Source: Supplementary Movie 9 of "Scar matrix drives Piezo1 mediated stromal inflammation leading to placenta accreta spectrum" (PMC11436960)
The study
The authors culture human endometrial stromal fibroblasts from patient biopsies, decidualize them (8-bromo-cAMP plus medroxyprogesterone acetate) on soft flat or stiff grooved, scar-like gels, and study how the matrix affects the cells and their interaction with invading trophoblasts.

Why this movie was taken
It is part of the tests of the stretch-gated, calcium-permeable channel Piezo1. Decidualized fibroblasts were loaded with the calcium dye Fluo4-AM (green, brighter when cytosolic calcium is higher). One field is shown; a printed label reads DMSO (vehicle) in the first frame and Yoda1 (a chemical Piezo1 activator) in the last. The methods give widefield calcium imaging at 1 frame per second for 2 or 3 min, and say Fluo4 bleaching was corrected in software. The file has 121 frames; it is not stated whether they form one continuous recording. No clock or scale bar is visible in the two frames seen. The substrate and Yoda1 dose for this movie are not stated.

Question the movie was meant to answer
Does the calcium signal in these cells differ between DMSO and Yoda1, and if so, in which cells and how?

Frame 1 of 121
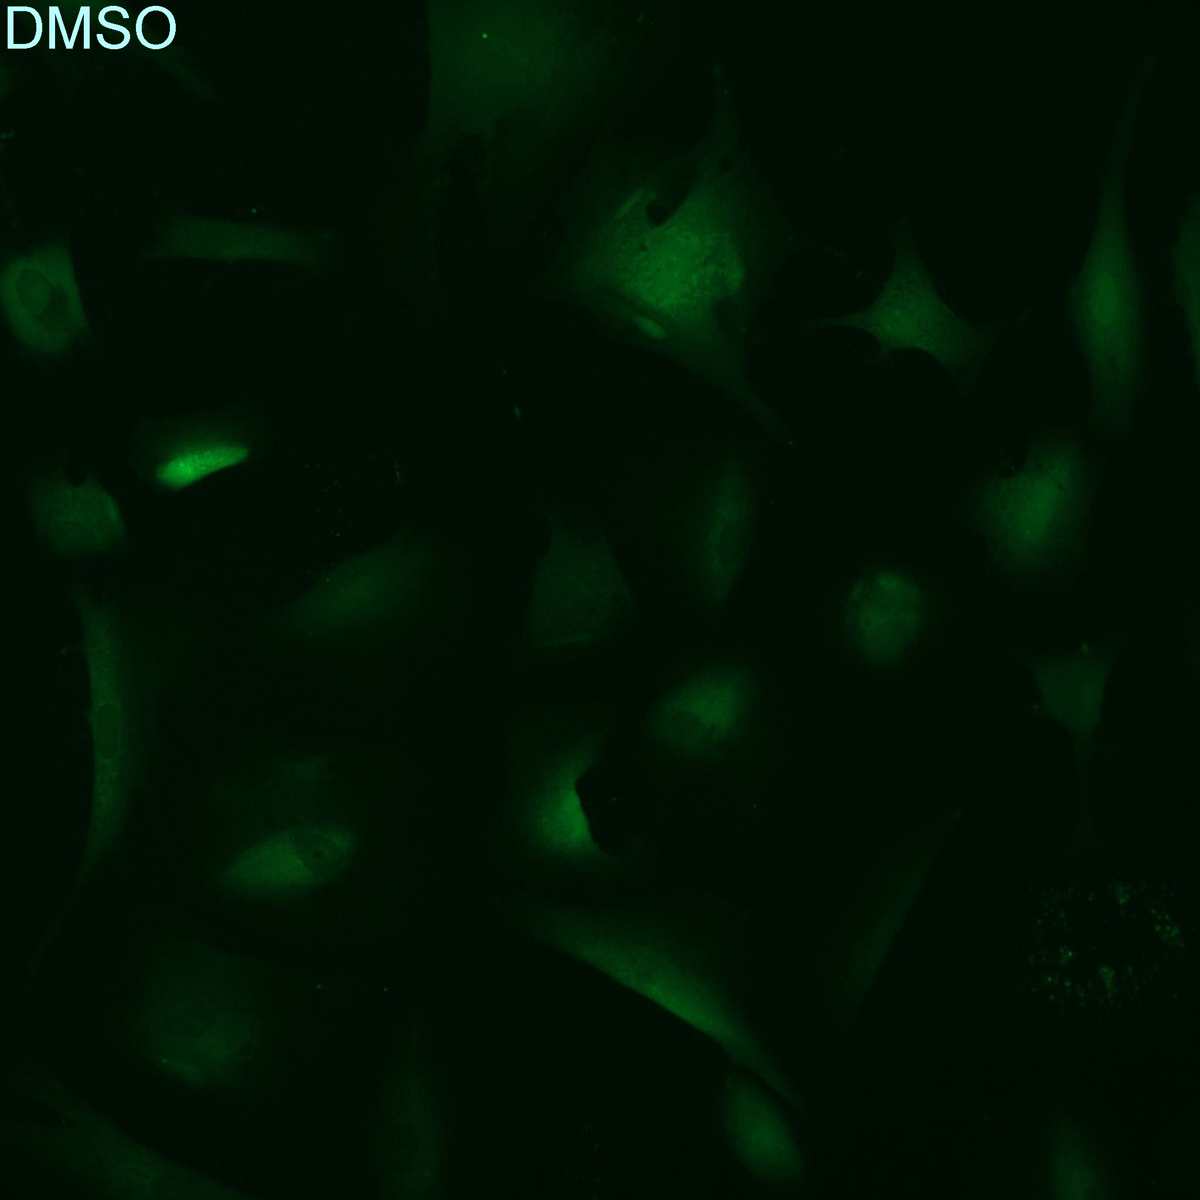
These are human endometrial stromal fibroblasts that have been decidualized, the progesterone- and cAMP-driven change that prepares the uterine lining to meet invading trophoblasts. A resting cell of this kind holds cytosolic calcium near 100 nM by pumping it out of the cell and into the ER, against a millimolar supply outside. Piezo1 in the plasma membrane can breach that gradient: membrane tension opens it, cations including calcium enter, and calcium from ER stores or store-operated channels may add to the rise. Yoda1 makes the channel open more readily, so it tests whether these cells carry functional Piezo1 without having to stretch them.

Under DMSO, most cells show dim, fairly even Fluo4 signal through spread, spindle-shaped or polygonal bodies, with a darker nucleus visible in a few. Several also spread very thin, barely visible lamellae, for example the half-moon cell and the long cell with a process, so neighbours lie closer than the bright bodies suggest and some may touch. One small, compact cell is much brighter; it could have high calcium, but Fluo4 is not ratiometric, so thickness or heavy dye loading would look the same. Another shows only scattered puncta over a dye-free interior, probably dye trapped in vesicles of a damaged, dying or leaky cell or its remnant. A single frame cannot show whether any cell is spontaneously active; each cell's own baseline is the fair comparison.

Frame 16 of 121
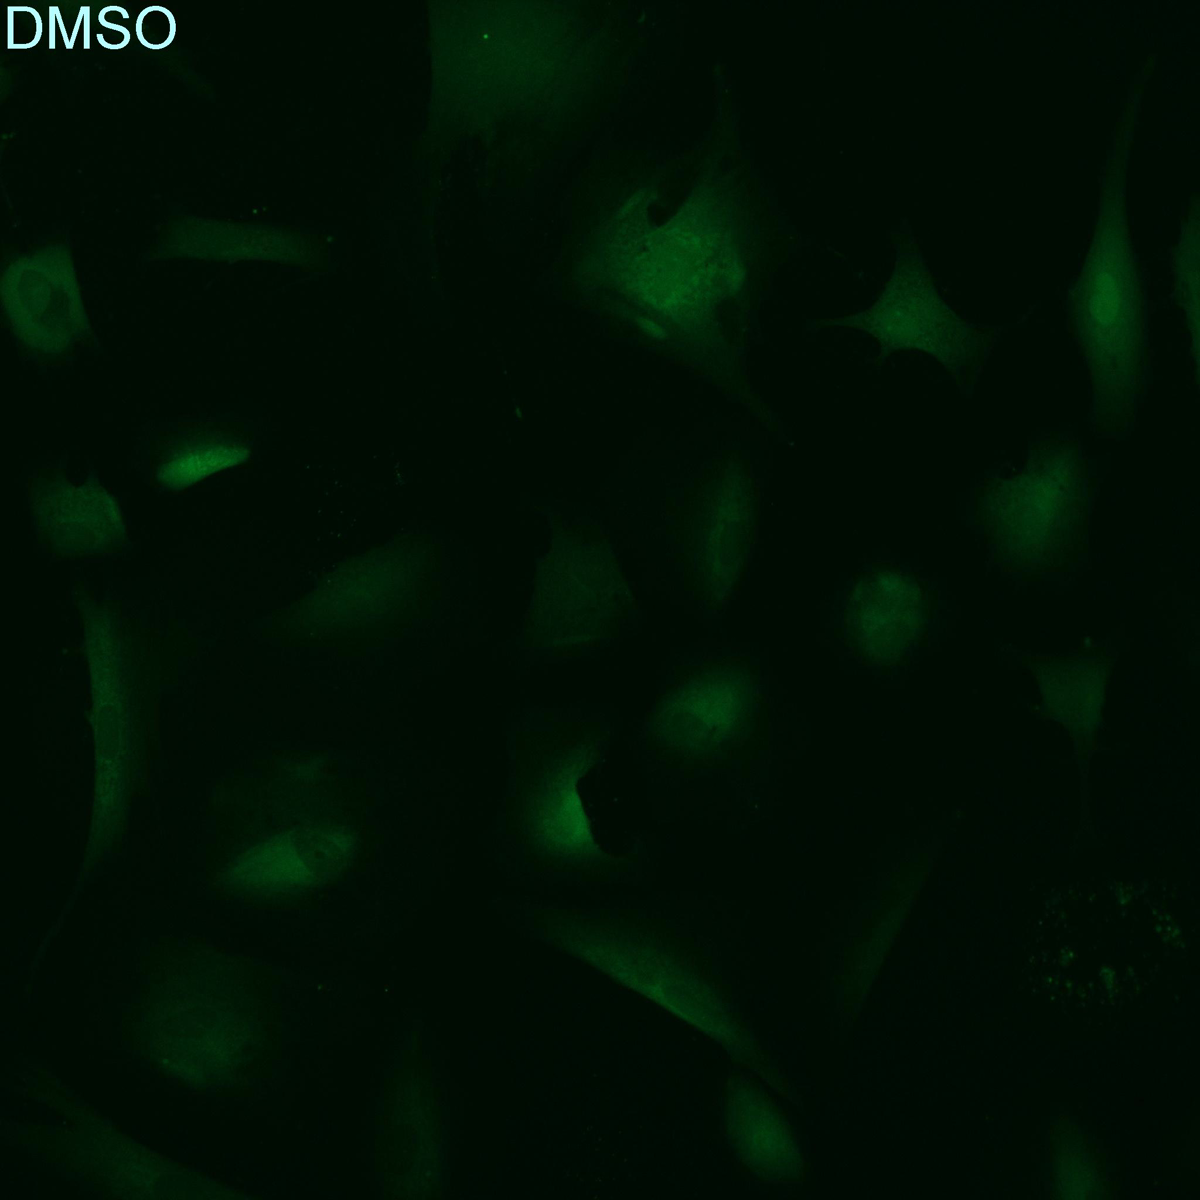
Under vehicle, individual cells drift in opposite directions while none fires abruptly and no wave passes between neighbours over these 15 frames (about 15 s if the stated 1 frame per second applies here). Most cells hold level, so influx and release from stores are balanced by pumping in them.

Some cells are coming down from a higher level. The compact cell loses roughly 40% of its Fluo4 signal while keeping its shape, the long fan-shaped cell low in the field about a third, and the broad cell above the round one and the large stellate cell about a fifth. Others, such as the oval cell and the bar-shaped cell, lose little or nothing. Bleaching should affect all cells in similar proportion, so calcium recovery, or dye loss peculiar to those cells, explains the falls better. They may have been stirred up just before recording, but that is a guess.

The tall spindle cell does the reverse, rising by about a fifth in its nucleus and cytoplasm alike, which suggests a slow spontaneous calcium rise under vehicle. The punctate cell stays punctate, consistent with trapped dye.

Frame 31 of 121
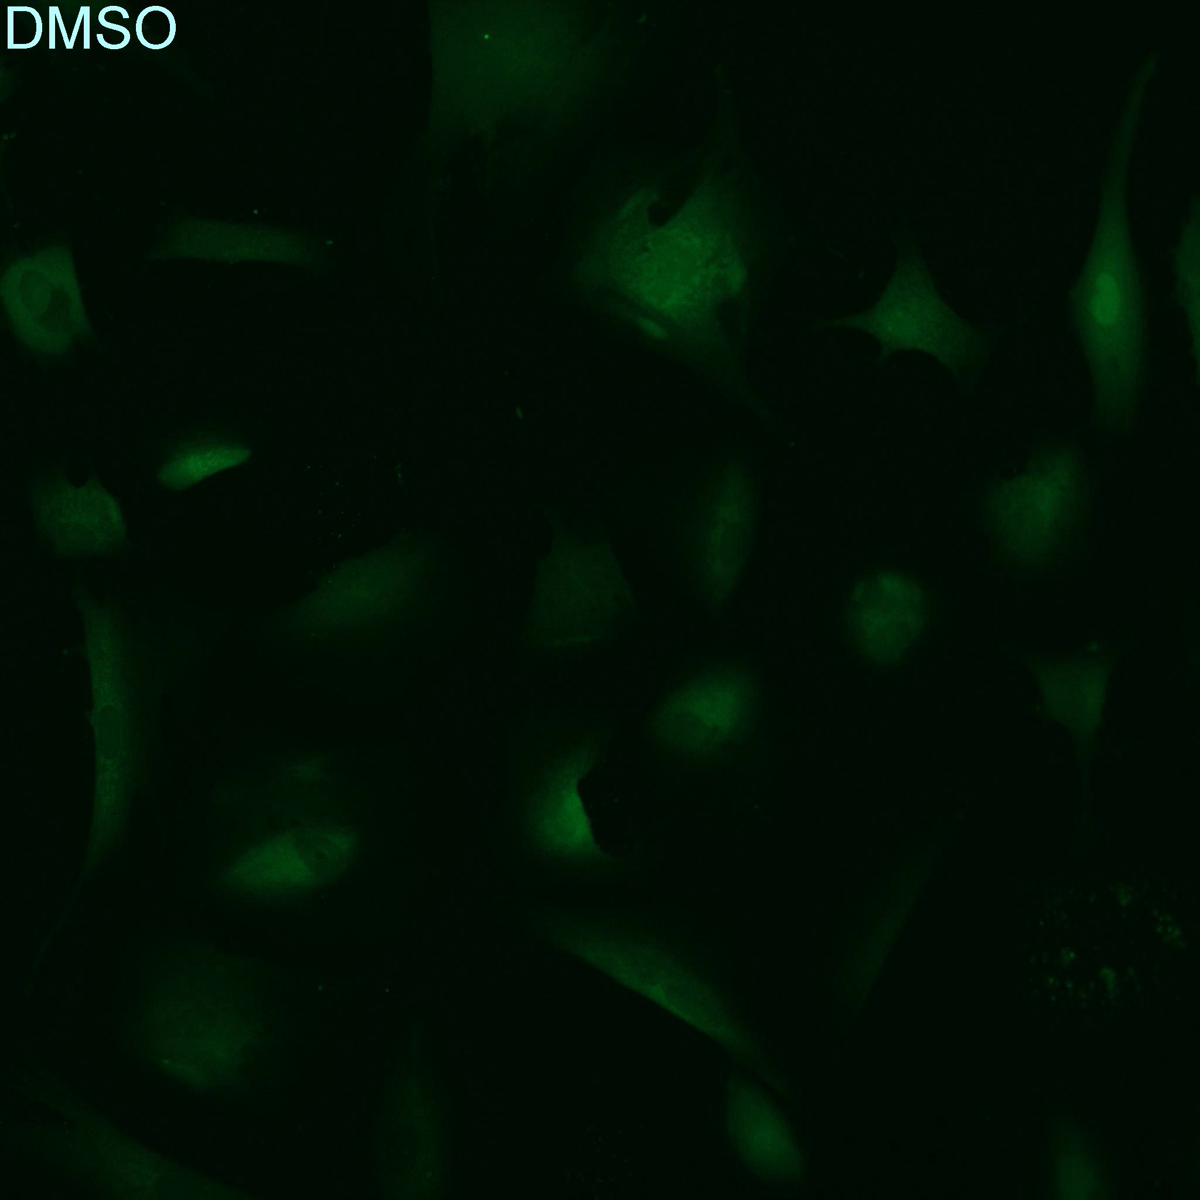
One cell is now near the top of a slow calcium rise under vehicle, while most others rest. The tall spindle cell has climbed smoothly to about a third above its first-frame level by frames 28-31, in its cytoplasm as well as in the bright oval that is its nucleus. Because both compartments brighten and most other cells stay level, a real calcium rise is more likely than a focus effect. The climb takes nearly 30 frames, so it looks like weak entry or store release outpacing clearance rather than a sharp release event. Piezo1 opened by the cell's own traction is one candidate, but nothing here identifies the source.

The compact cell loses about another quarter of its signal and is flattening out near a stable level, as expected of a cell returning to rest. The broad cell above the round one also drifts down a little further. No wave passes between neighbours, and the tall spindle cell's rise has not recruited the small stellate cell beside it.

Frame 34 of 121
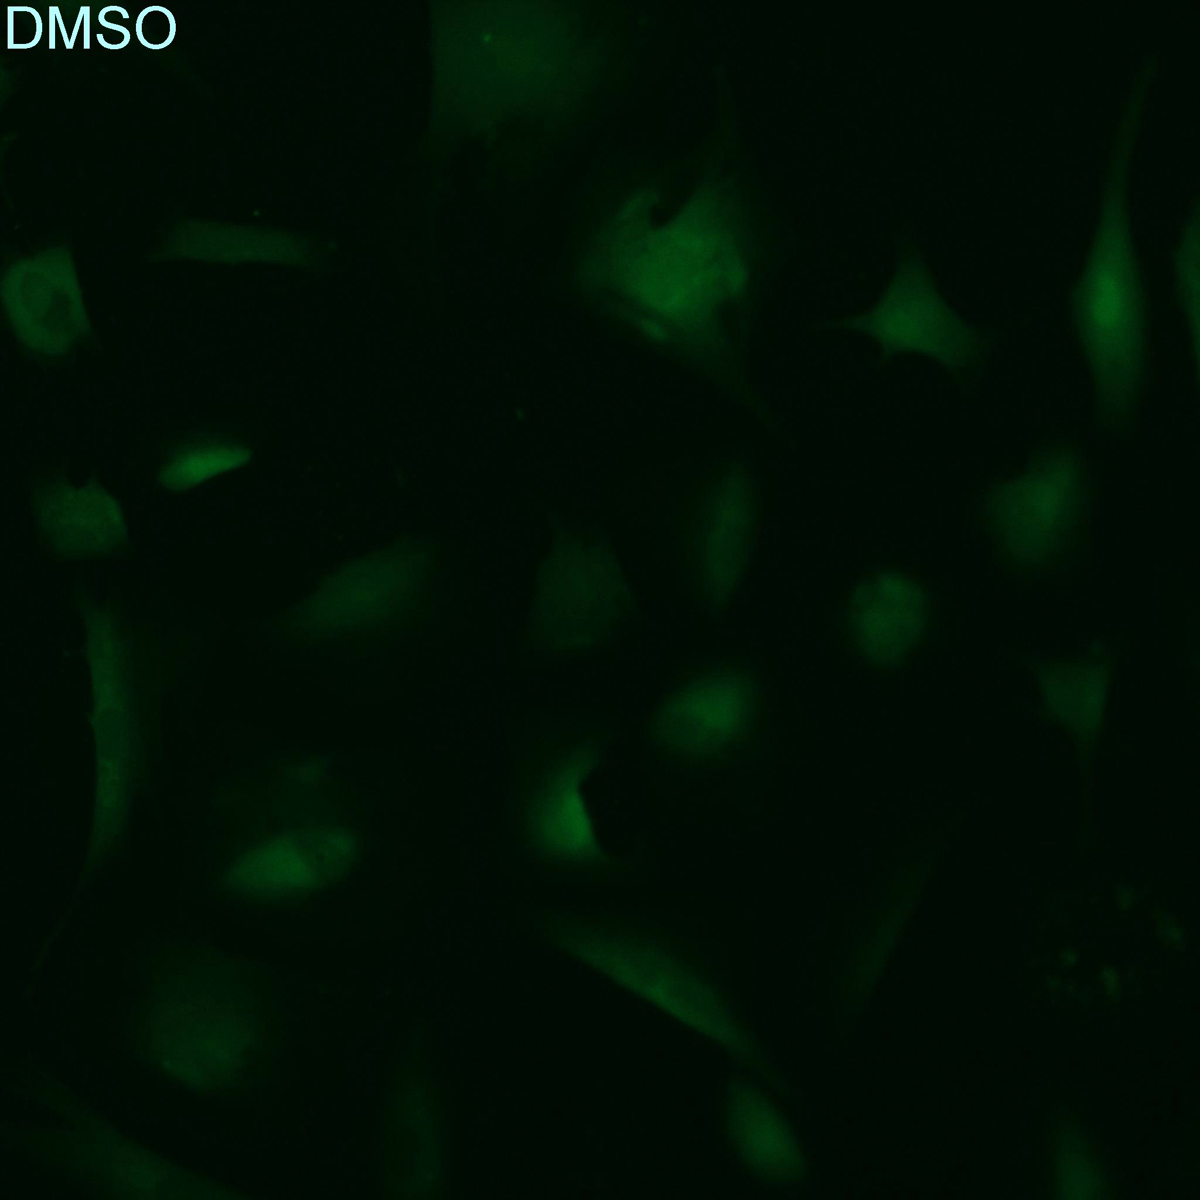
The cells show no calcium response in these three frames: each keeps its level through frame 33, and the tall spindle cell has only just passed the top of its slow rise. At frame 34, fine cytoplasmic texture and nuclear outlines soften together in cells that do not touch, and many of the smallest puncta in the punctate cell vanish while the larger ones blur. Calcium release should differ in size and timing from cell to cell, and a cell would not shed vesicles in a single frame, so a loss of focus is the better reading. The whole field also shifts slightly sideways in that frame, which suggests the dish or stage was bumped, perhaps while solution was handled; that cause is a guess.

The small stellate cell beside the tall spindle cell looks smoother, but its total Fluo4 signal does not rise. A mechanical jolt can in principle open Piezo1, so the next tens of frames are worth watching for delayed rises, but no cell answers it at once.

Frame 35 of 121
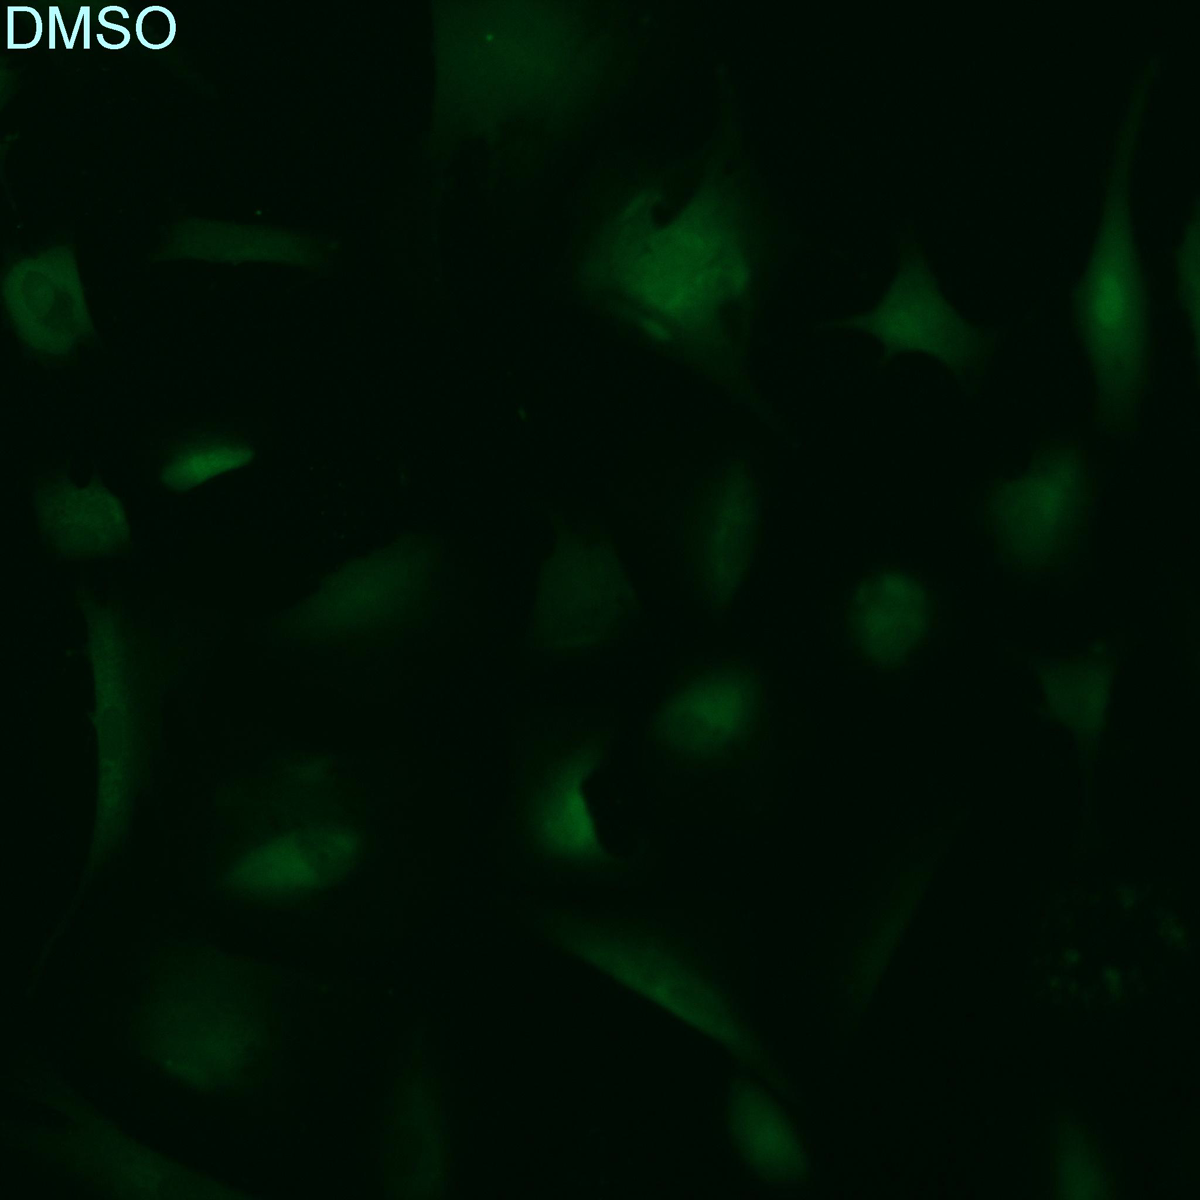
The cells still give no immediate calcium response to whatever disturbed the field at frame 34. One frame later they remain mostly out of focus: nuclear outlines firm up only slightly, fine cytoplasmic texture is still missing, and the punctate cell shows only its larger clumps, still blurred. The whole field has shifted a little further sideways, so the cells were displaced together relative to the camera. That supports a bump to the dish or stage rather than a change inside the cells.

The small stellate cell keeps the same Fluo4 level, and the tall spindle cell slips only slightly from its peak. A jolt can open Piezo1 in other cells, but if this one did so here, the entry was too small or too brief to show within about two seconds at the stated rate. Blur spreads light without making much of it, so whole-cell signal remains usable even though nuclear and cytoplasmic detail does not.

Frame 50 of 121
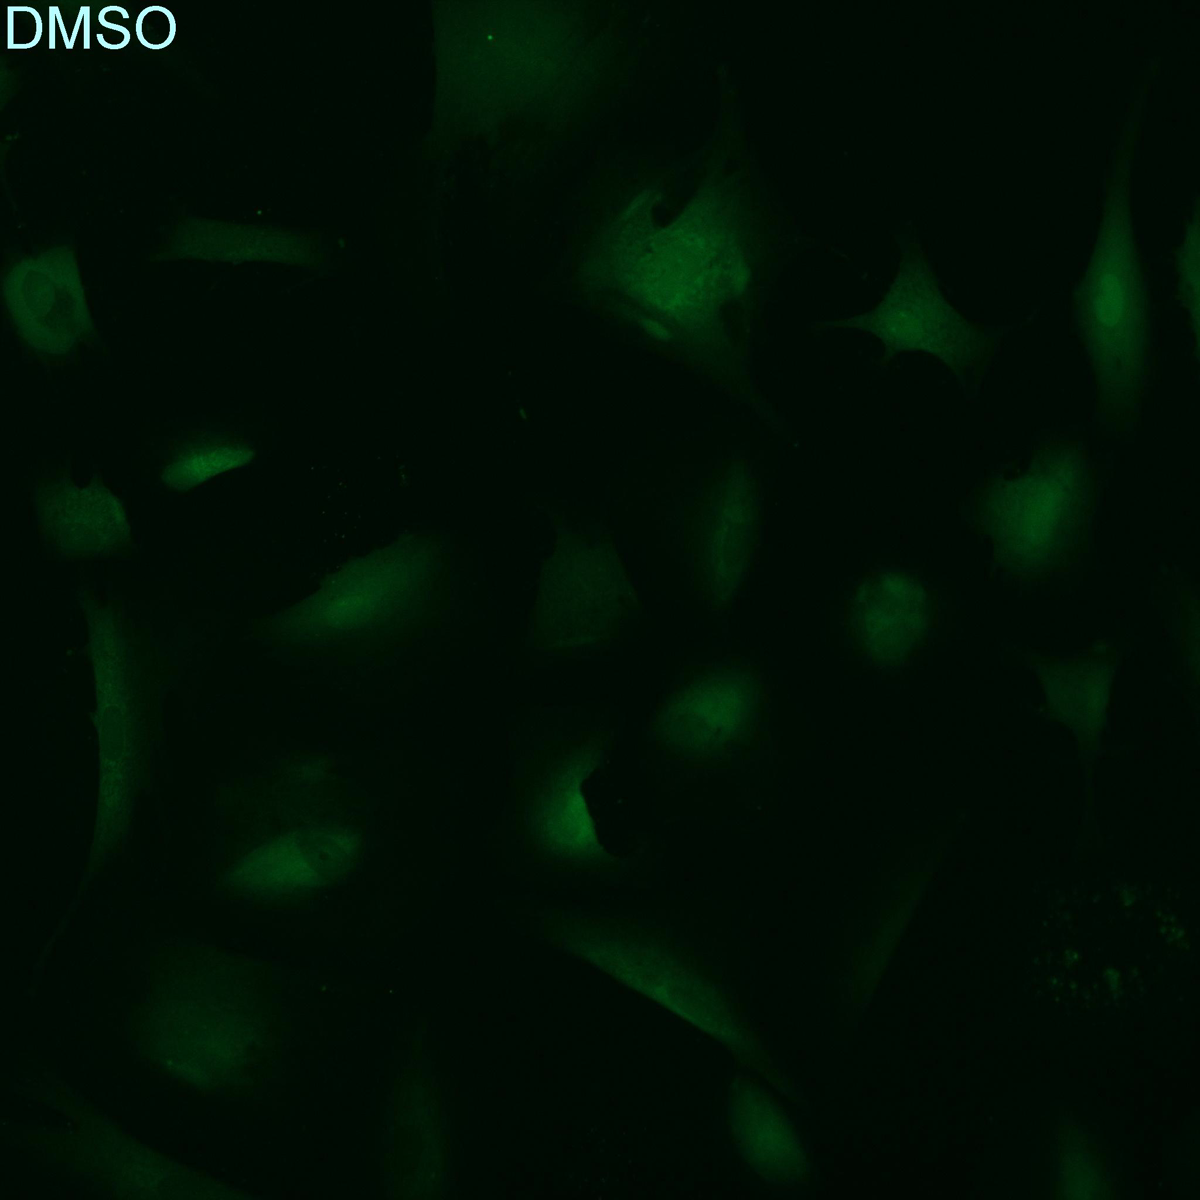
Two cells raise their calcium while the label still reads DMSO, and a third is recovering. The oblique spindle cell between the compact cell and the cell with a dark, sharply outlined nucleus creeps up to about frame 40, then climbs faster, reaching some 70% above its frame 35 level by frame 50, most at its centre. The broad cell above the round one stays flat until about frame 45 and then rises by nearly half, with no wave crossing the gap between them. The tall spindle cell meanwhile falls slowly from its earlier peak, so its rise was a transient, lasting tens of frames.

Focus returns abruptly at frame 37, when texture and the small puncta reappear, well before the fast climbs. Most other cells hold level afterward, so focus cannot explain the rises. They suggest weak influx or store release outpacing clearance. Both climbs follow the bump to the field by several frames, so a delayed mechanical response is possible, but spontaneous activity is at least as likely, and nothing here identifies the channel. Either way, Yoda1 responses must be judged against real vehicle activity.

